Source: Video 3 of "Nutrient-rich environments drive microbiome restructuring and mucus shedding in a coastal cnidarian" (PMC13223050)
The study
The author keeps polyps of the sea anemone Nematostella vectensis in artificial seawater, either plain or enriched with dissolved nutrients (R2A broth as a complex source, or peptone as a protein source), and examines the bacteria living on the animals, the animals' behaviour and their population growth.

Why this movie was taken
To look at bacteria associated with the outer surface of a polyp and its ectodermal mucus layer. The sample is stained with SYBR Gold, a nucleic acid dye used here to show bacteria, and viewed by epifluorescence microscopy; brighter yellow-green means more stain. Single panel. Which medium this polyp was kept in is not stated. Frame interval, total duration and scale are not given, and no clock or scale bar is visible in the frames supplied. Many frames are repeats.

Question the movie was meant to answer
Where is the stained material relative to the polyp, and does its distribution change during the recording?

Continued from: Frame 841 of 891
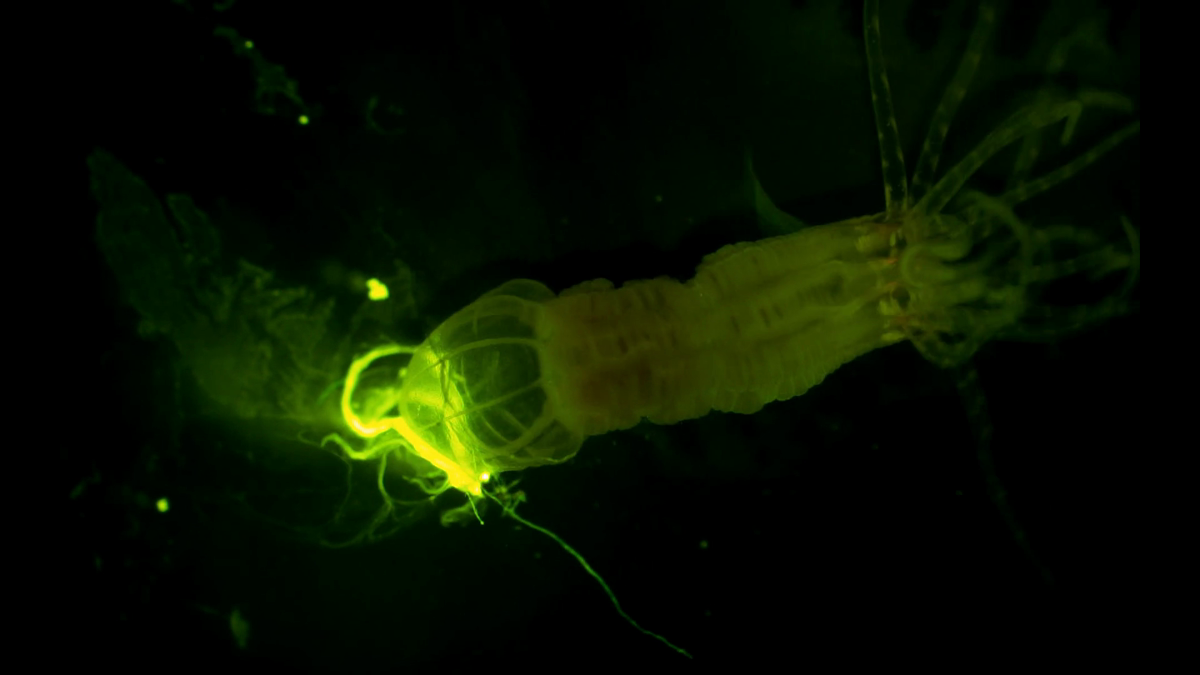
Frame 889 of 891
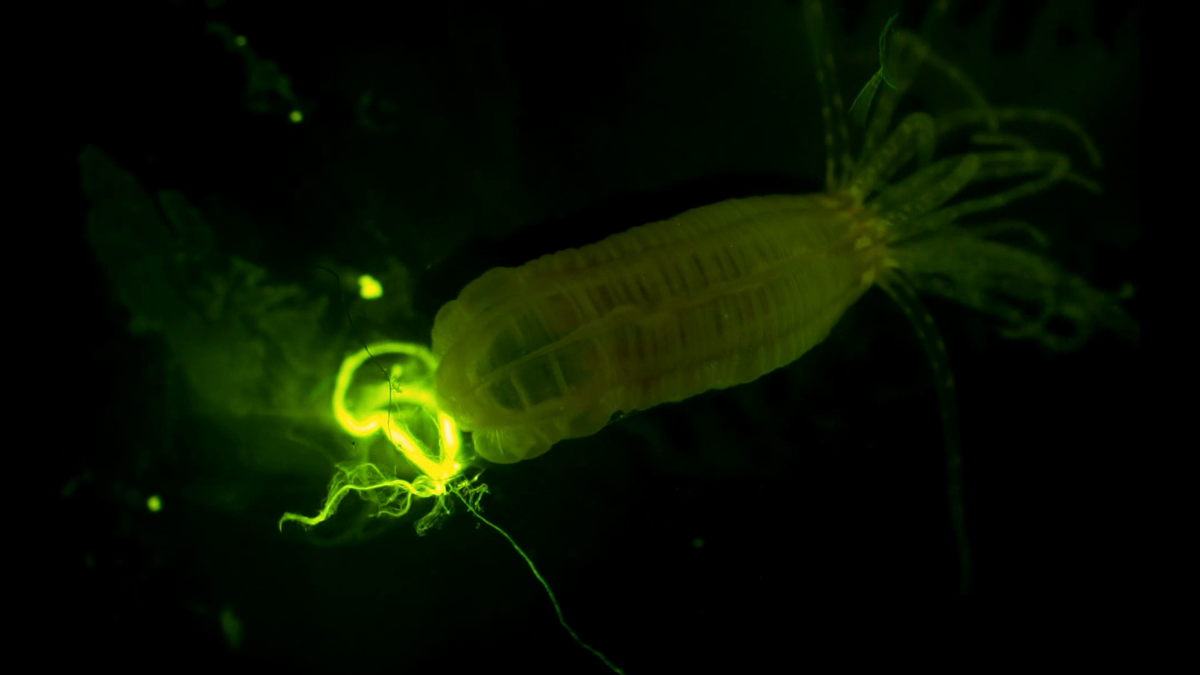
The polyp slips its foot almost completely out of the stained sleeve, which stays behind against the sheet as a collapsed hoop. The foot first rounds up and draws off the rope as the column swings straight, then reinflates against the sleeve, and finally withdraws into a thick-rimmed, lobed end while the column broadens into a wrinkled barrel. The oral end does not advance, so longitudinal muscle probably pulls the foot up and returns its fluid to the column. The tentacles fan out again.

Each time the foot refills, the bright band shows across it; when it withdraws, that band remains with the rope as the hoop's second limb. This confirms that the band belongs to the sleeve rather than to the wall of the foot.

Loop and rope hold their place against the debris, supporting anchorage, while the cord's tail swings outward. The column and foot are now nearly free of bright stain. Shedding looks almost complete, but the hoop still meets the foot's edge, so final separation is not shown.

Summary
The polyp is a fluid-filled muscular tube with ring muscle around the column and longitudinal muscle in its mesenteries (PMC4088927). Circular muscle probably squeezes gut fluid along the body and longitudinal muscle shortens it, while surface mucus forms a separate, cohesive coat. No clock is available, so times are frame numbers. At frame 1 a stained belt encircled the mid-column, with a strand and coiled cord nearer the foot. From the start to about 400, peristaltic waves ran into the foot every 16–18 frames, gathering and re-draping this material, partly reversibly. Wherever their course along the foot could be followed (299–475), the constrictions ran toward its tip. The animal turned and folded (245), then straightened and lengthened (299–401). After about 473 the foot shortened repeatedly and the rhythm became irregular; the oral end withdrew abruptly at 557 and reopened. An arched loop beside the waist held its place against a crumpled sheet. From about 695 the foot withdrew through the belt in pulses, sometimes slipping back (841). By 889 the sleeve was left as a collapsed hoop and rope at the foot's edge, and the column and foot were nearly free of bright stain.

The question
The movie answers this clearly for large-scale distribution, but only partly for bacteria. Bright stain lies mainly in a belt and cords on the outside of the column, while tentacles and bare body wall stay dim (1, 243). It does change: it gathers into a narrow waist band (431, 647), then ends beside the foot as a hoop, rope and threads (715–889). The best reading is that the polyp pulls out of its mucus sleeve. Final separation is not shown here, since the hoop still meets the foot's edge. In the study's other fluorescence movie (Supplementary Video 2) a polyp does come completely free: it contracts its oral column out of a similar stained hoop, which stays where it was. Single bacteria are not resolved, host nucleic acid could contribute, and jumps hide some steps.

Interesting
Anchorage may help shedding. The loop kept its place by the sheet from its exposure (about 269) to the end while the body swung, pumped and moved away, and a similar arch stood there early on (29–79). A tether could let muscle strip the coat. I am moderately confident; the hoop left in place in the other movie fits, without showing what holds it. Cutting the connection, or comparing polyps on clean and debris-covered surfaces with timed imaging, would test it.

The coat behaves as an elastic, fibrous fabric that pleats, ropes and forms threads. Mucins, extracellular DNA, discharged nematocyst threads or filamentous bacteria could give it strength. The mechanical behaviour is clear but the composition is a guess. Lectin staining, bacterial FISH, nematocyst markers and DNase treatment would separate these.

The polyp probably egests nucleic-acid-rich material. A stained spot seen near the pharynx moved toward the mouth (577–613), a pellet then sat at the oral disc (617), moved out among the tentacles (625) and came to rest by the sheet (629), as the foot emptied. I am fairly confident, though the spot was briefly obscured just before the mouth and its source is unknown. So the animal may release stained material from its gut as well as from its surface. Feeding a distinct fluorescent tracer and filming the mouth continuously would test it.

